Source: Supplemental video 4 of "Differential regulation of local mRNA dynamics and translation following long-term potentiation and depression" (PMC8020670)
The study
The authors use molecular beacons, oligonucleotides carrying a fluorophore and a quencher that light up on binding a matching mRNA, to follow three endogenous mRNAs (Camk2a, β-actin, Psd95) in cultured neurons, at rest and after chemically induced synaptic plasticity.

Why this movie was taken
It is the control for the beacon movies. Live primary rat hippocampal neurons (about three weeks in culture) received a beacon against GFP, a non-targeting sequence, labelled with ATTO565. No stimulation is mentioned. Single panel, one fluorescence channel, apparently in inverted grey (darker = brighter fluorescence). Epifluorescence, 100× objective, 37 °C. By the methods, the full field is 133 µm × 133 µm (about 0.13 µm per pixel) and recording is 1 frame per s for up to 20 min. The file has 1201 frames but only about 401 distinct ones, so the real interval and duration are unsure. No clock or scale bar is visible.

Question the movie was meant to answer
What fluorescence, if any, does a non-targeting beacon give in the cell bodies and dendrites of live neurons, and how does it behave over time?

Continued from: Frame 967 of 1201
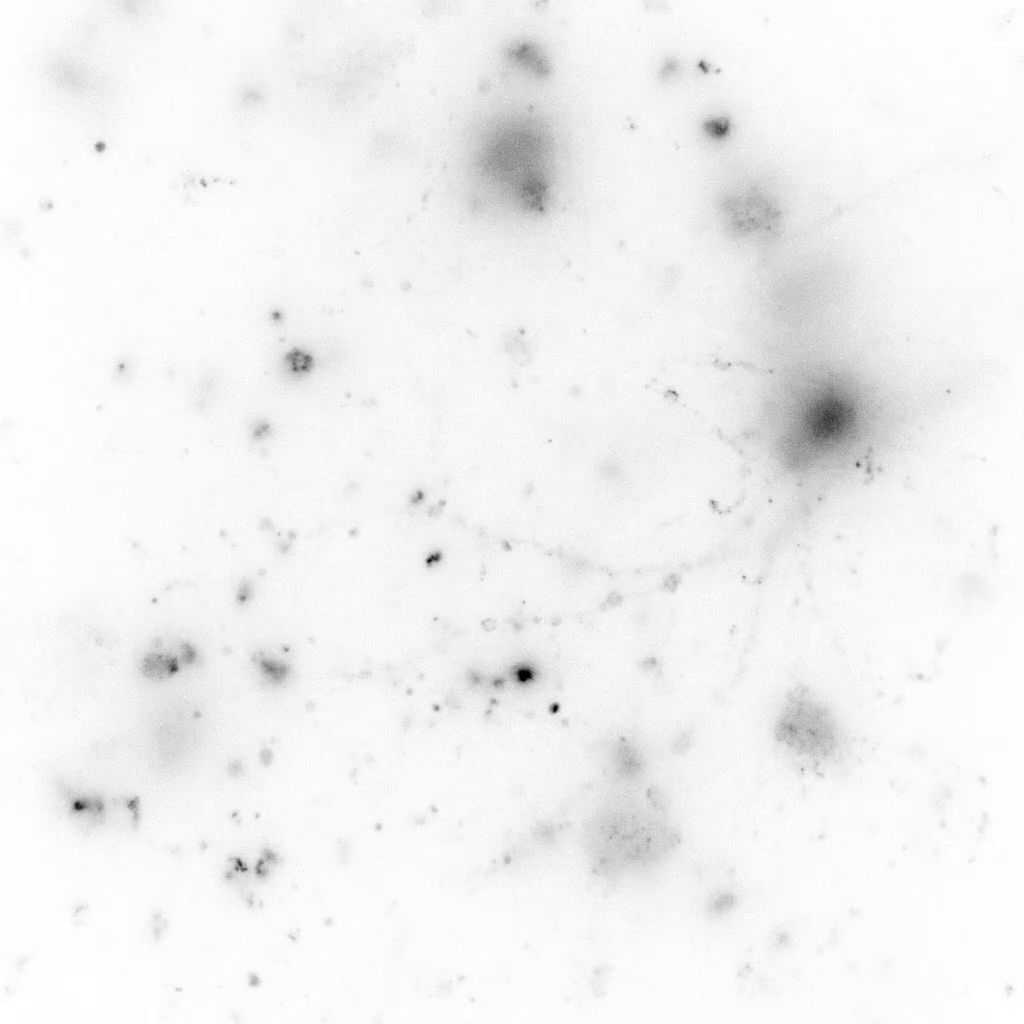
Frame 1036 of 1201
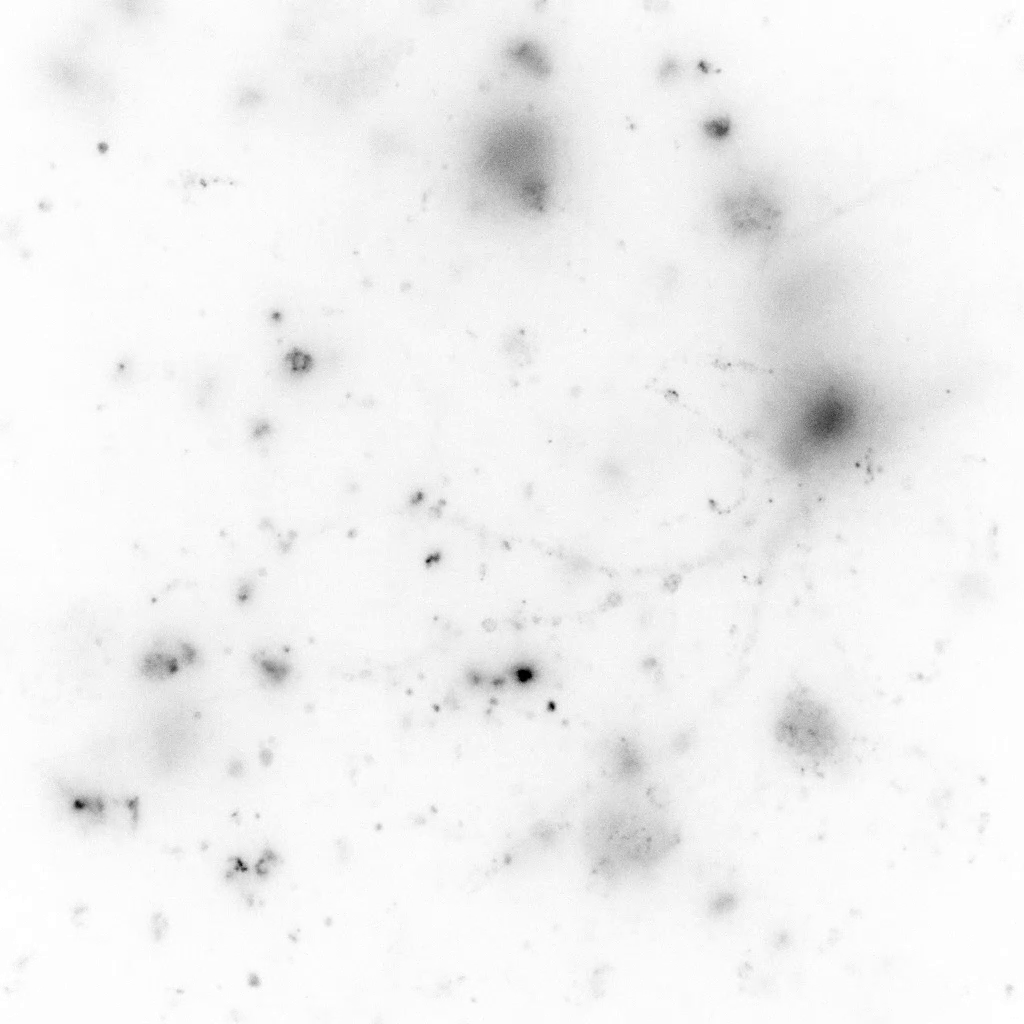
The neurons keep the non-targeting beacon's beads and clusters anchored over this interval, probably 25 to 70 s. Beads along the curved process make no directed run, and the pale rings strung below it keep their order and spacing. This fits fixed swellings of a neurite or trapped vesicles equally well, but not travelling cargo.

A faint spot near the isolated body far from the bright soma does move. After holding still, it travels about 2 µm, mostly within some 20 frames. A rounded body below it stays in place while the bright part of its rim swings to the opposite side. These could be a small vesicle or particle slipping free and a larger one turning, perhaps in local fluid motion, since the isolated body itself shifts by about 0.4 µm.

The compact spot beside the brightest cluster stays nearly still, then shifts by almost half a micrometre near the end. A loosely tethered vesicle or particle that slips would explain it.

The faint process descending from the bright soma keeps its contrast, and the soma's glow does not rise, so non-specific opening still does not visibly accumulate.

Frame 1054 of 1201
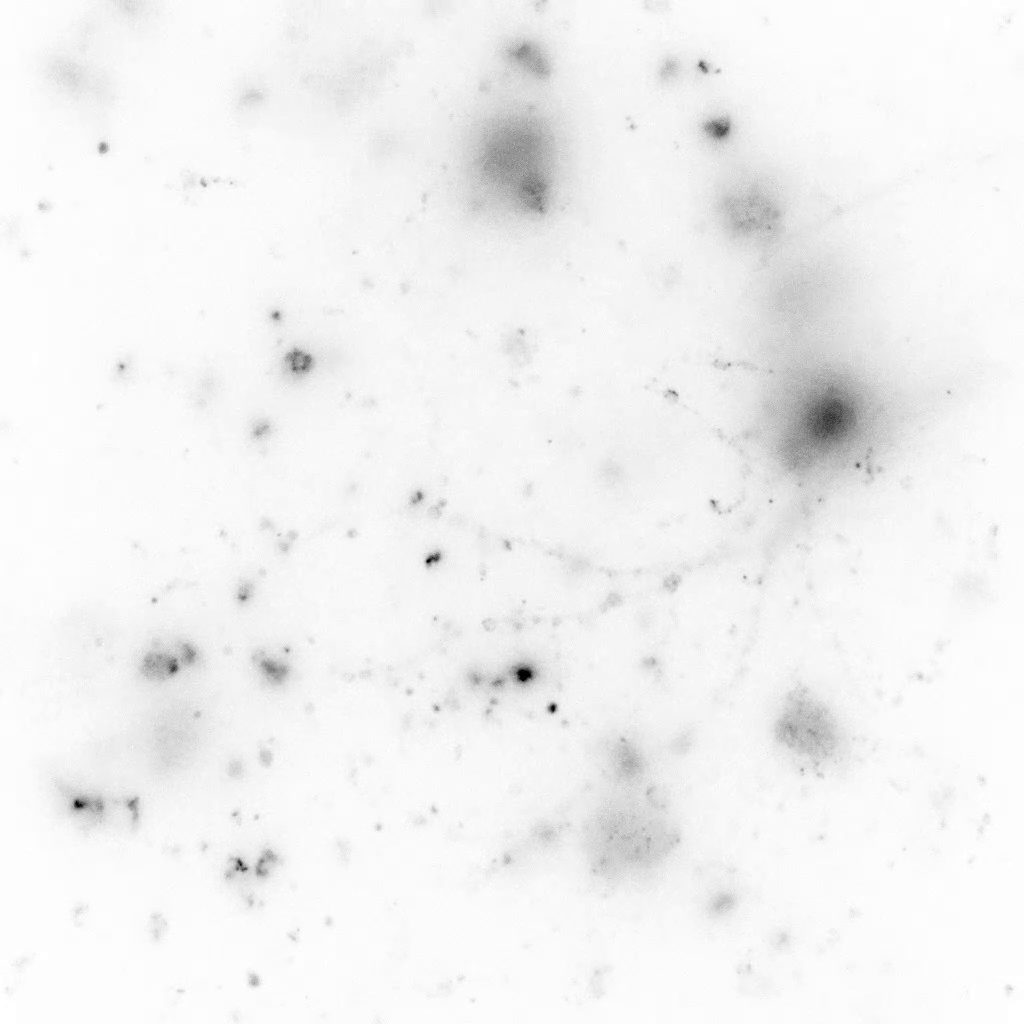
The neurons keep the non-targeting beacon's signal anchored over this short interval, probably 6 to 18 s. Beads along the curved process and the pale bodies strung below it hold their order and spacing, although a motor-driven cargo at about 1 µm/s could have crossed several of those gaps.

The compact spot beside the brightest cluster moves back by about 0.3 µm, undoing part of its recent slip, while the cluster next to it stays fixed. Slipping and returning over less than its own diameter suits a vesicle or surface particle on an elastic tether better than motor transport. The isolated spot far from the bright soma barely moves, and the faint spot near it that had just travelled stays at its new position.

The pale bodies keep their outlines, with no sign of swelling or fusion. The bright soma's glow is within about 1 per cent of its earlier value, so non-specific opening still does not visibly accumulate.

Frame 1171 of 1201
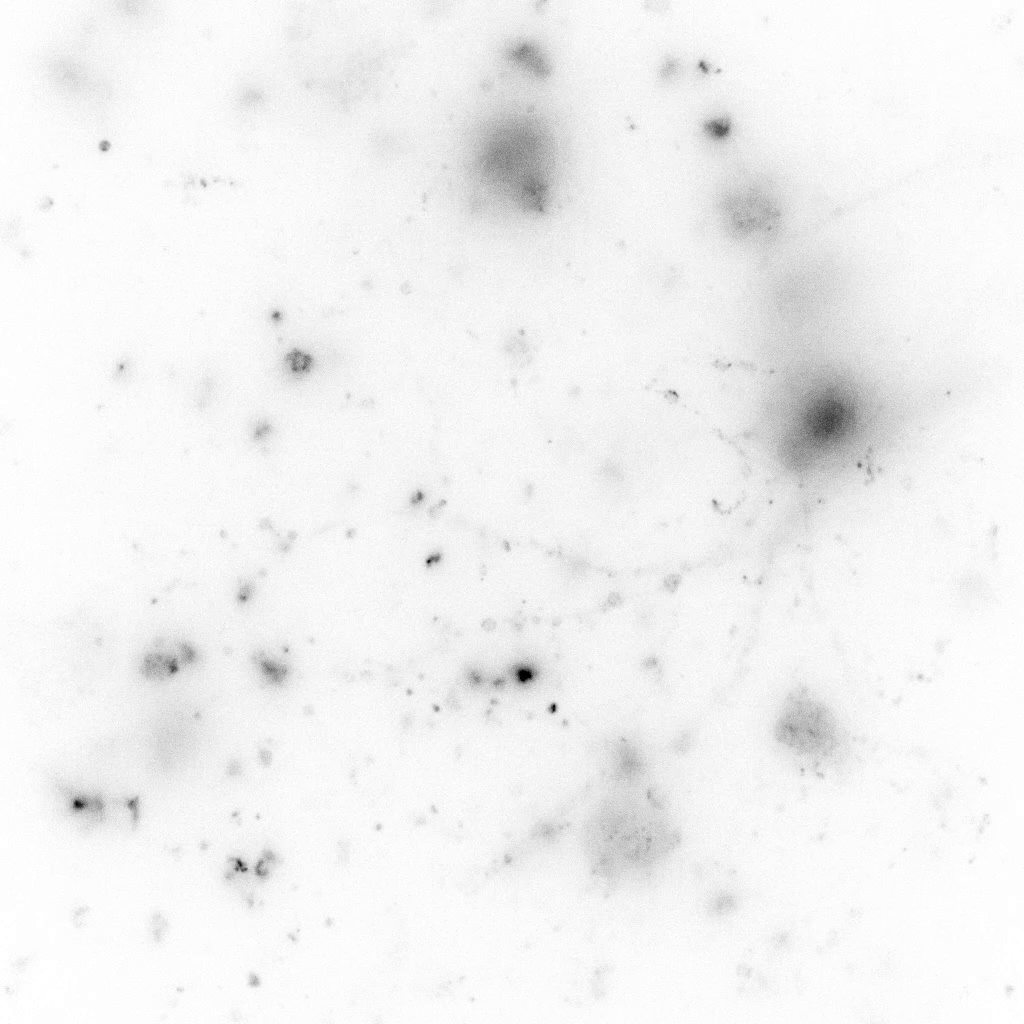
The neurons keep the non-targeting beacon's signal anchored over this interval, probably 40 to 120 s. Beads along the curved process and the pale bodies strung below it hold their order, and the compact spot beside the brightest cluster ends within 0.1 µm of where it was.

The faint spot near the isolated body, which had travelled, moves part of the way back, by somewhat under a micrometre. The rounded body below it again stays put while the bright part of its rim returns to the other side. Two such reversals fit tethered or rotating particles rather than cargo being delivered somewhere.

The isolated spot far from the bright soma shifts by about 0.3 µm and still looks lobed, consistent with the same body turning.

The two faint processes diverging below the bright soma keep their contrast, with no front advancing from the cell body, so there is no sign of beacon entering dendrites. The soma's glow does not rise, so there is still no sign of accumulating open beacon.

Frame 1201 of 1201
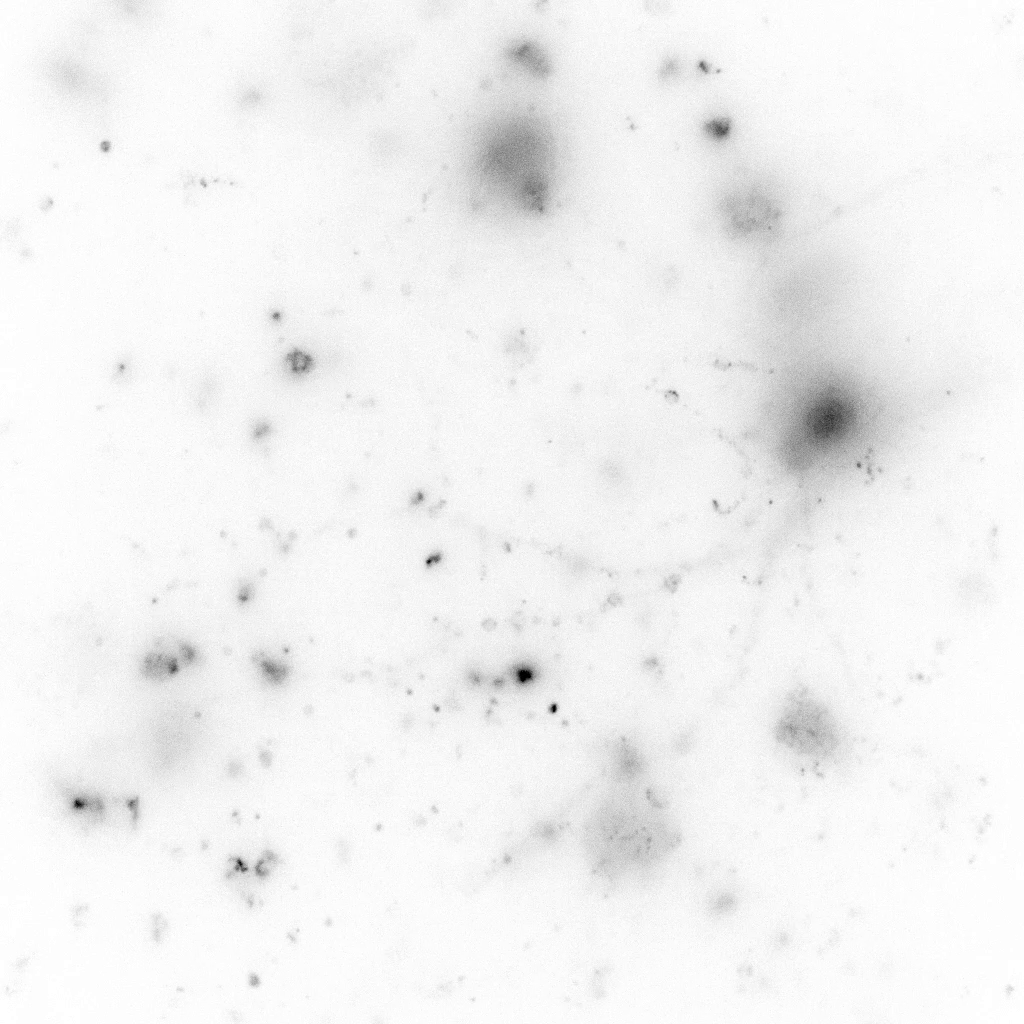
The neurons keep the non-targeting beacon's signal anchored to the end, over a last interval of probably 10 to 30 s. Beads along the curved process and the pale bodies below it hold their order, and the compact spot beside the brightest cluster stays still. The isolated spot far from the bright soma shifts by only about 0.1 µm.

The two diverging processes below the bright soma keep their faint contrast, and the soma's glow stays level, so beacon is neither draining from nor filling these dendrites visibly.

Overall, without a matching mRNA these cells still show somatic haze and dendritic puncta. The beads on the processes stayed fixed throughout and open beacon did not steadily build up in the bright soma, but a few faint spots elsewhere moved 1 to 3 µm in hops or reversals, so movement alone does not identify mRNA. Several weaker clusters lost half or more of their signal while strong ones kept most of theirs. Faster runs by dim particles could have been missed, and without beacon-free neurons, autofluorescence cannot be separated from trapped or degraded beacon.

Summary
In these neurons, a beacon should light up when a matching mRNA opens its hairpin. This one targets GFP, which they should not express, so its signal represents background: probably incompletely quenched or non-specifically opened beacon, trapped or degraded beacon, and autofluorescence. At the start, two somata glow diffusely, others are granular, and puncta and ring-like clusters dot thin processes. Over the movie, probably 7 to 20 min, this arrangement persists. Beads along the curved process keep their positions from frame 1 to 1201, and the brightest clusters neither split nor travel. Larger isolated bodies wander by under a micrometre. A few faint spots off the beaded processes do move 1 to 3 µm, by hops or reversals. The faint processes keep nearly steady contrast, with no advancing front. The bright soma's glow varies by under a tenth, rising to about frame 739 and then falling, while several weaker clusters fade by half or more.

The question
The movie answers this partly. The control cells are not dark: frame 1 already shows diffuse somatic signal, granular somata and puncta along neurites, and most of it stays in place. A stationary punctum with a targeted beacon is therefore weak evidence of mRNA, all the more because most dendritic β-actin mRNA particles are also stationary in other work (PMC10946522). Movement is not quite absent: one faint spot hops about 3 µm in all between frames 61 and 196, and another reverses by about 3 µm near frames 454 to 478. These are rare, whereas in the study's Camk2a-beacon movie a dendrite near the soma is crowded with shifting, short-lived puncta. Frequent runs along dendrites would thus stand out, but a lone dim run would not. The movie does not identify the source of the signal, as it has no beacon-free neurons or organelle marker. Fast runs by dim particles could have been missed, and the uncertain frame interval prevents firm speeds.

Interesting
1. Faint spots move without a target mRNA. One holds still to frame 61, hops by 85, hops again by 115 and reaches a short column of puncta by about 196. Stop-and-go motion suggests a vesicle pulled briefly, but diffusion between sticking points is possible. I am fairly sure of the movement, not the cause. Track it with endosome and lysosome markers, with and without microtubule depolymerisation.

2. Several pools fade unequally. A small granular body between the two glowing somata and several weaker clusters lose half or more of their signal by frame 1201, most of it before frame 700, while the brightest cluster does not fade. Differences in bleaching, chemistry or loss of contents could explain this; focus is less likely because neighbours stay steady. Focus-locked z-stacks at different light doses, including cells without beacon, would test it.

3. Some rounded bodies 2 to 3 µm across stay in place while bright parts of their rims shift or circulate, as at frames 172 to 184 and 979 to 991. They may be turning particles or vesicles with moving contents. I am fairly confident of the internal movement. Membrane and LAMP1 markers would help decide what they are.

